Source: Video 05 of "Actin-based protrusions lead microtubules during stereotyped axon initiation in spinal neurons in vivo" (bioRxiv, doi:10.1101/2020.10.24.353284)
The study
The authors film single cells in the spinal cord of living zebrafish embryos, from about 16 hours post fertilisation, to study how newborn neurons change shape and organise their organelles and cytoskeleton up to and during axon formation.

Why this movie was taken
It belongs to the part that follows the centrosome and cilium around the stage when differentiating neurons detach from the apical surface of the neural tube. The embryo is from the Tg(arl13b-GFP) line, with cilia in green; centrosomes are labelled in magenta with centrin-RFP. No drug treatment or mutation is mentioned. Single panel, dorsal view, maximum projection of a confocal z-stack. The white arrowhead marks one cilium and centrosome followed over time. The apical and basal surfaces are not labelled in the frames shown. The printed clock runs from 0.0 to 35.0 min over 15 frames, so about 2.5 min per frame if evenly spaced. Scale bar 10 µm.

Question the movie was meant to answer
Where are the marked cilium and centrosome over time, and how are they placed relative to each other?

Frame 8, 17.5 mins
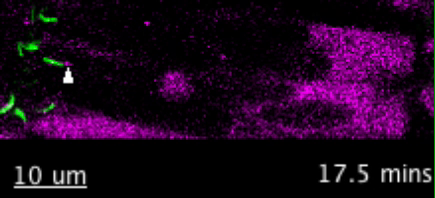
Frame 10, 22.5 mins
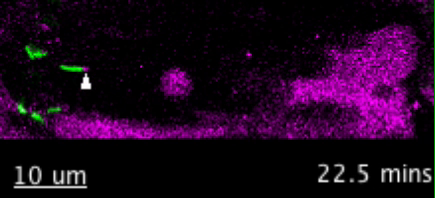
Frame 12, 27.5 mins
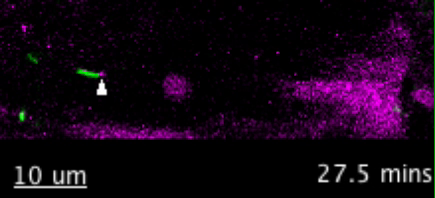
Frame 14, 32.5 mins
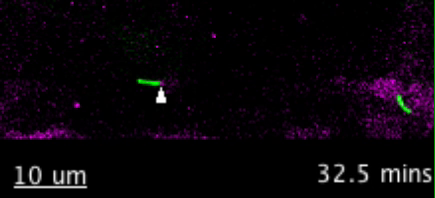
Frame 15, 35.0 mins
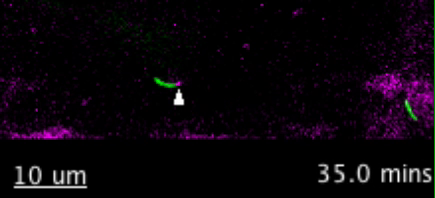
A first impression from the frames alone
A full-length cilium is carried several micrometres through packed tissue: what encloses it?. Seen: the Arl13b-labelled cilium stays about 3 µm long and trails its basal body far from the row of neighbouring cilia. Established: a docked primary cilium projects outside the cell, and in chick apical abscission sheds most of the ciliary membrane. Inference: here the cilium must either stick out of a retracting process tip between neighbouring cells, or lie in a membrane-lined pocket inside the cell. The two differ in what the cilium can sense and in how the centrosome moves. The movie cannot separate them.

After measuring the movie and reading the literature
A whole cilium travels inward with its centrosome
In one newborn zebrafish spinal-cord cell filmed here, a roughly 3-micrometre cilium travels about 18 micrometres into the tissue behind its centrosome without measurably shortening, as the source paper already reports; the movie cannot show what membrane encloses it.

The question is what encloses a cilium that leaves the apical surface with a newborn spinal neuron. That cannot be tested here: no movie or figure of the source combines a membrane label with a cilium label, so the answer below is inference. The observation itself can be tested, for one marked cilium.

That cilium measures 3.15 µm (SD 0.14) in frames 5-15, with no trend. The centrosome leads and the cilium points apically in 15 of 15 frames. Measured against a tissue landmark, the pair moves 18.5 µm. Over the first big jump, the cilium moves 28 px while tissue landmarks move 0 to -3 px along that axis.

Some measurements narrow this. In frames 1-8 about half of the raw movement is landmark shift, and the cilium is barely beyond its neighbours; it clearly departs from frame 9. In frames 13-15 the neighbour row is absent and red signal is about sixfold lower, so depth or signal has changed and the distance from the row is extrapolated. A second, far-right cilium also moves 11 px basally in those frames; taken wholly as drift it would cut 6.7 µm to about 5.2 µm.

The source reports the result: this movie is Fig 2D, Fig 2E plots constant length in 6 of 7 cilia, and the text says cilia are retained.

The reader is right that the movie cannot separate the alternatives, but two are too few: a cilium can sit in a partial pocket or leave the flank of the process. In the one cell of Fig 2A, the centrosome lies about 1.5-2.6 µm behind the membrane tip in five of seven panels, which would make a 3 µm cilium overlap the process; in the last two it lies about 5-7 µm behind, which fits an enclosed or lateral cilium better than one on the tip (by eye). That cell carries no cilium label.

The nearest paper, on zebrafish retina, found by electron microscopy cilia on retracting processes both with and without a pocket, always pointing apically; in 2 of 6 live cells the cilium moved basally before the process detached. Vesicle-enclosed cilia there were short and pointed basally or basolaterally. Yet in cultured cells fully internal cilia can be as long as emerged ones, so constant length does not decide it.

I conclude that the observation is real and already published. For spinal cord the enclosure is open, with a probably ordinary answer of a partial pocket or flank position (about 55%). Full internalisation has no direct support. A surface-accessible ciliary tag with mosaic membrane label would decide it.

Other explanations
1. Wholly outside, standing on the very tip (about 22%). For: EM of one cilium at the apical tip of a retracting retinal process; some cilia without pocket. Against: the centrosome-to-tip gap in Fig 2A (1 cell).
2. Wholly inside a closed membrane compartment (about 15%). For: centrosome well behind the tip in late Fig 2A panels and within the projected soma outline in Video 06; in cultured RPE cells fully internal cilia are as long as emerged ones (4.2 vs 4.3 µm) and Arl13b does not separate them. Against: no cilium label in those cells; the vesicle-enclosed cilia seen in zebrafish retina were short and pointed basally or basolaterally.
3. Arl13b signal without an axoneme (about 5%). Against: narrow rod of constant length joined to centrin at one end. No axoneme marker is present, so not excluded.
4. Drift or identity swap (about 3%). Against: landmark-relative movement of 18.5 µm; only this rod is near the mark in frames 9-15. Part of the slow phase, frames 1-8, is drift or tissue movement.

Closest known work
Nearest: PMC4823885 (Lepanto 2016, zebrafish retina; opened, passages). Same: Arl13b-GFP cilia on retracting apical processes, pointing apically; EM with and without a ciliary pocket; in 2 of 6 live cells with an apical cilium it moved basally before the process detached and the tip later caught up. Differs: retina, cilium lost before detachment in 4 of those 6, no centrosome track. What is left as new: only which arrangement applies in spinal cord, and that is unmeasured.
PMC9638849 (published form of the source; opened, passages): same result.
PMC7252506 (chick spinal cord; opened, passages): after abscission an Arl13b particle regrows into a cilium; differs in not keeping full length.
PMC8566538 (review; opened, passages): cites basolateral cilia on newborn basal progenitors (Wilsch-Brauninger 2012, not opened).
PMC4972980 (IN/OUT assay; opened, passages): method separating inside from outside cilia.
PMC5653239 (chick/mouse; abstract opening only): ciliary membrane shed.

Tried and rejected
Drift as the whole cause: rejected, though it contributes to frames 1-8 and one of six tissue correlations failed. Shortening: none in frames 5-15; frames 1-4 unusable. Centrin-RFP haze as a cell outline: rejected, a round body lies ahead in frame 13, a faint haze in 14, none in 15. Process-tip speed as a test of whether the cilium outruns the tip: rejected, Video 04 arrowheads are hand placed, held over several frames and jump about 5 µm in 6 min near the end, so speeds overlap. Thin tip filament in Video 04 as the cilium: no cilium label. Automatic fit of the round body was spoiled by the arrowhead in frames 13-15 and redone for frame 13.

